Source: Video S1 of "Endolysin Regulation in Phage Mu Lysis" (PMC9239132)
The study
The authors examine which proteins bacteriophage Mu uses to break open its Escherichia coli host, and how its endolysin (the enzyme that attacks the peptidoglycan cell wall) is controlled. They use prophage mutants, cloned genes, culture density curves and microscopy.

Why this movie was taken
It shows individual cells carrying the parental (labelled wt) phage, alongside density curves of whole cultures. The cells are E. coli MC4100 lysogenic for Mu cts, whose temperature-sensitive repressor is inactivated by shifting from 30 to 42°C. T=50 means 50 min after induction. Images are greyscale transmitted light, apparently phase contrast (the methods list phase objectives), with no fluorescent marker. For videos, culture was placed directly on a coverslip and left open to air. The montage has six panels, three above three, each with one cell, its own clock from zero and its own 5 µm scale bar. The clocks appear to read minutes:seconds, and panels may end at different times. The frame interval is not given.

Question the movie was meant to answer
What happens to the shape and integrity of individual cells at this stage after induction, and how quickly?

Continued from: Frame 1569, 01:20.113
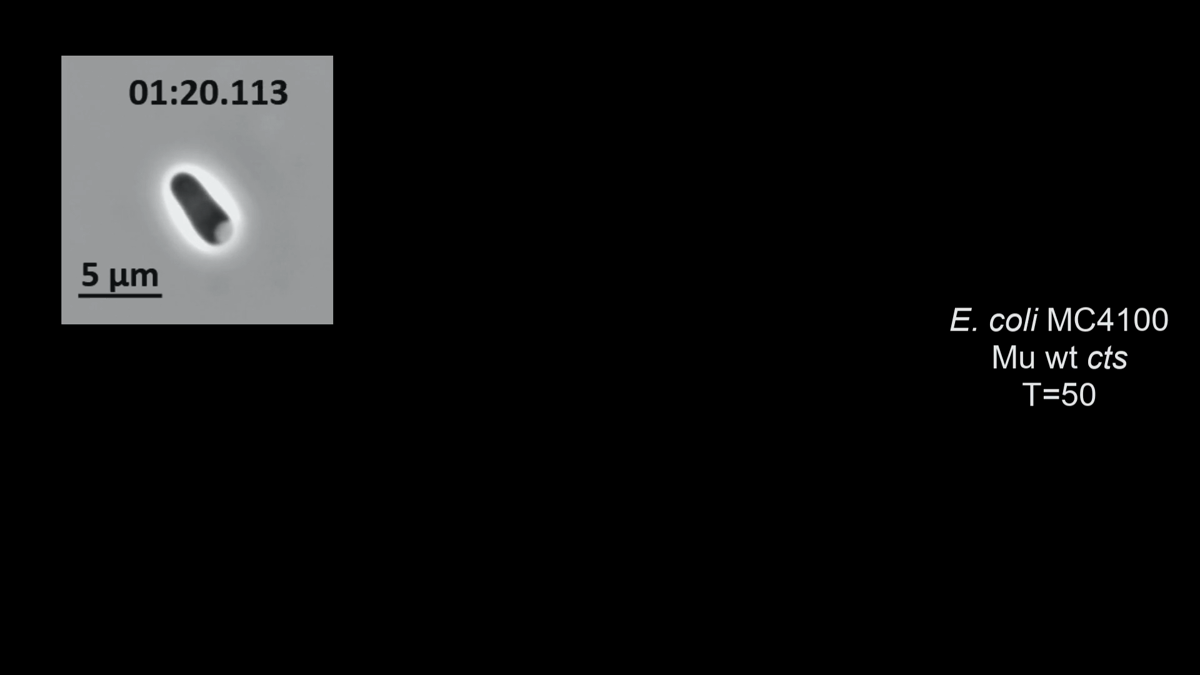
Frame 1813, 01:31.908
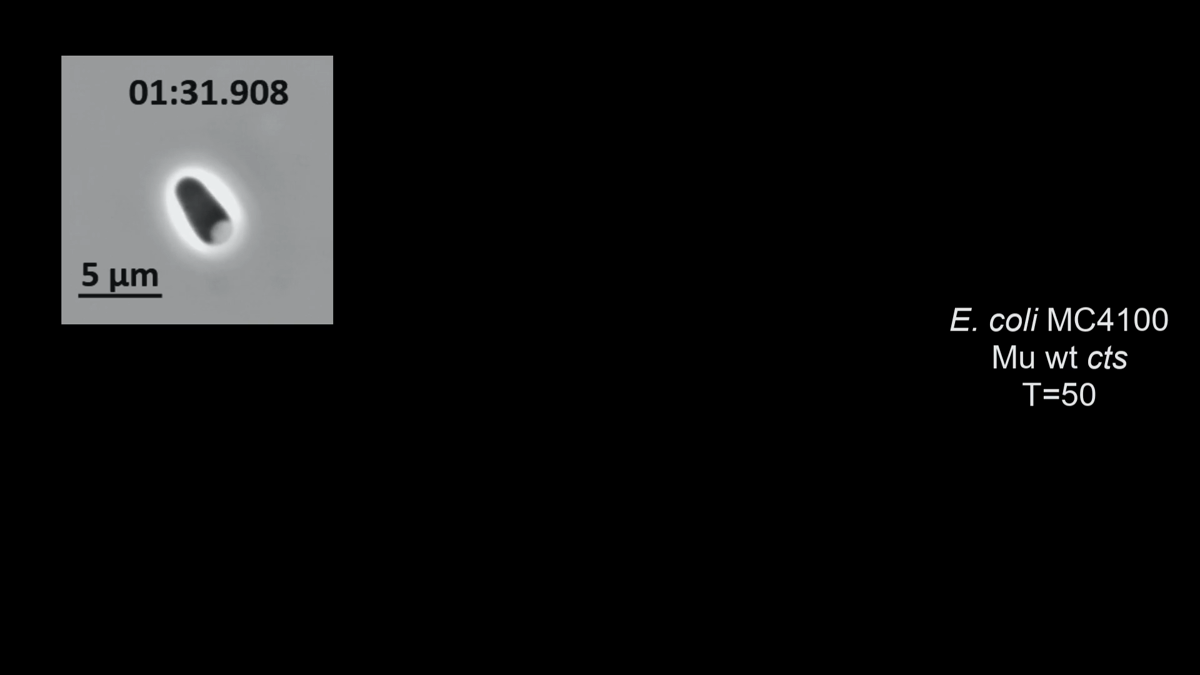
The last cell is slowly yielding while still holding its contents. Over about 12 s the rod shortens by roughly half a micrometre and becomes stouter, tapering from a broad end beside the polar compartment to a narrower opposite pole. The change is gradual and holds at several angles as the cell swings. Tilting could shorten the outline but would not readily broaden it, and drying could add to the shrinkage without explaining the widening. The peptidoglycan is therefore probably being weakened by gp22, letting turgor push the rod toward a rounder form, as in the upper right cell but more slowly and less completely.

The polar compartment becomes slightly larger and rounder, and the cytoplasm keeps a sharp concave edge against it, still phase-dark. The inner membrane therefore still holds at 92 s. This continued shortening strengthens the view that the envelope is weakening ahead of failure, although no breach is visible yet.

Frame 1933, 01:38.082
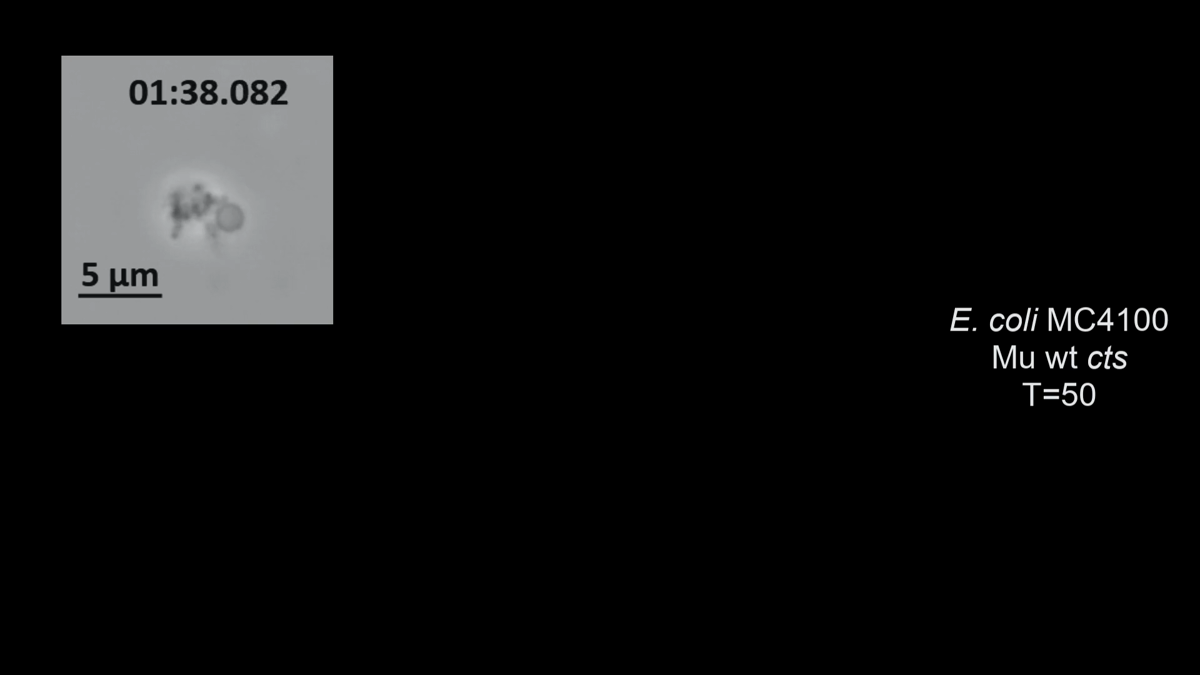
The last cell lyses, so all six have now burst. Its halo and density begin to fade at about 92.7 s, and by 92.9 s its cytoplasm is mid-grey, so the inner membrane and outer envelope are both open. The body is palest beside the polar compartment, which probably marks the breach and again puts it next to such a compartment.

The rod outline survives only briefly: about half a second later the body has contracted into a short, dark clump, and by 95 s it is ragged pieces that slowly loosen over the next 3 s. The clump is probably crumpled envelope with leftover cytoplasm. This collapse is much faster than in the lower left ghost, which fits the earlier shortening and broadening as signs that gp22 had already weakened the wall widely.

The polar compartment stands free of the rod outline as a smooth sphere about 1.7 µm across and slightly darker than the medium, so a closed membrane probably still holds some solutes or protein inside it.

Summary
Induced Mu lysogens must open the inner membrane, peptidoglycan and outer membrane to release virions. In the published model, SAR endolysin gp22 is freed from the membrane with gp25's help and cuts the wall, and spanins disrupt the outer membrane. The movie shows only the mechanical results.

All six cells began as dense rods, three with a pale polar compartment; the upper left and upper middle cells gained a pale polar gap while being watched. Every cell's dense body shortened and widened before bursting, from about 3% of its length in the lower left cell to about 30% in the upper left. The upper middle and upper left cells changed faster as lysis approached. Wall weakening is the likely cause: SAR or secreted endolysin of other phages makes rods contract in this way [PMC12642591, PMC10865782]. All six then emptied on their own clocks: lower right at about 24.5 s, lower middle at 30.5 to 31 s, upper right at 32 s, lower left at 38 s, upper middle at 64.4 s and upper left at 92.8 s. Most density was lost in about 0.2 to 1 s. Ghosts then tore, folded or collapsed over about one second to tens of seconds.

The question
The movie answers this partly. It is clear about integrity: every cell goes from dense and phase-dark to an emptied remnant in about a second or less, as around upper middle 01:04.422 and upper left 01:32.880. It also shows two timescales, slow contraction over tens of seconds and then sudden emptying. Shape at lysis varies. Upper right is rounded and lumpy but dense at 31.844, upper middle is a stubby egg at 01:04.253, whereas the lower three cells emptied as rods. Complete rounding is therefore not required. The movie does not show which protein drives each step or how common each route is, since the cells were chosen. Drying is not excluded, but it does not explain the widening. Each clock starts at an arbitrary moment, so differences in lysis time between cells cannot be compared.

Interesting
1. The polar compartment can outlive the cell as a smooth sphere (lower middle 37.677; upper left 01:38.082). It is probably a closed membrane vesicle, perhaps swollen periplasm. Its survival is clear, but its identity is uncertain. Inner-membrane, outer-membrane and periplasmic fluorescent markers would identify it; uninduced cells and sealed chambers would test heating and drying.

2. Breaches often appeared beside this compartment (lower left, lower right, upper middle, upper left), though the lower middle cell's breach lay near the far pole. The junction may be a weak site. Confidence is low to moderate with so few cells. Faster imaging of many cells, with wall and membrane labels, could map the breaches.

3. How long a ghost held together did not follow shape alone. The lower left cell, which shortened least, left the longest-lasting ghost (about 40 s or more), while the rounded upper right and broadened upper left cells fell apart within seconds. However, the lower right cell was still a slender rod and collapsed in about a second, after shortening by about 15%, and upper middle lasted about 11 s. The amount of wall digested before lysis may matter more than shape. Confidence is low to moderate. Labelling peptidoglycan with fluorescent D-amino acids, and varying gp22 or gp25 expression, could test this.

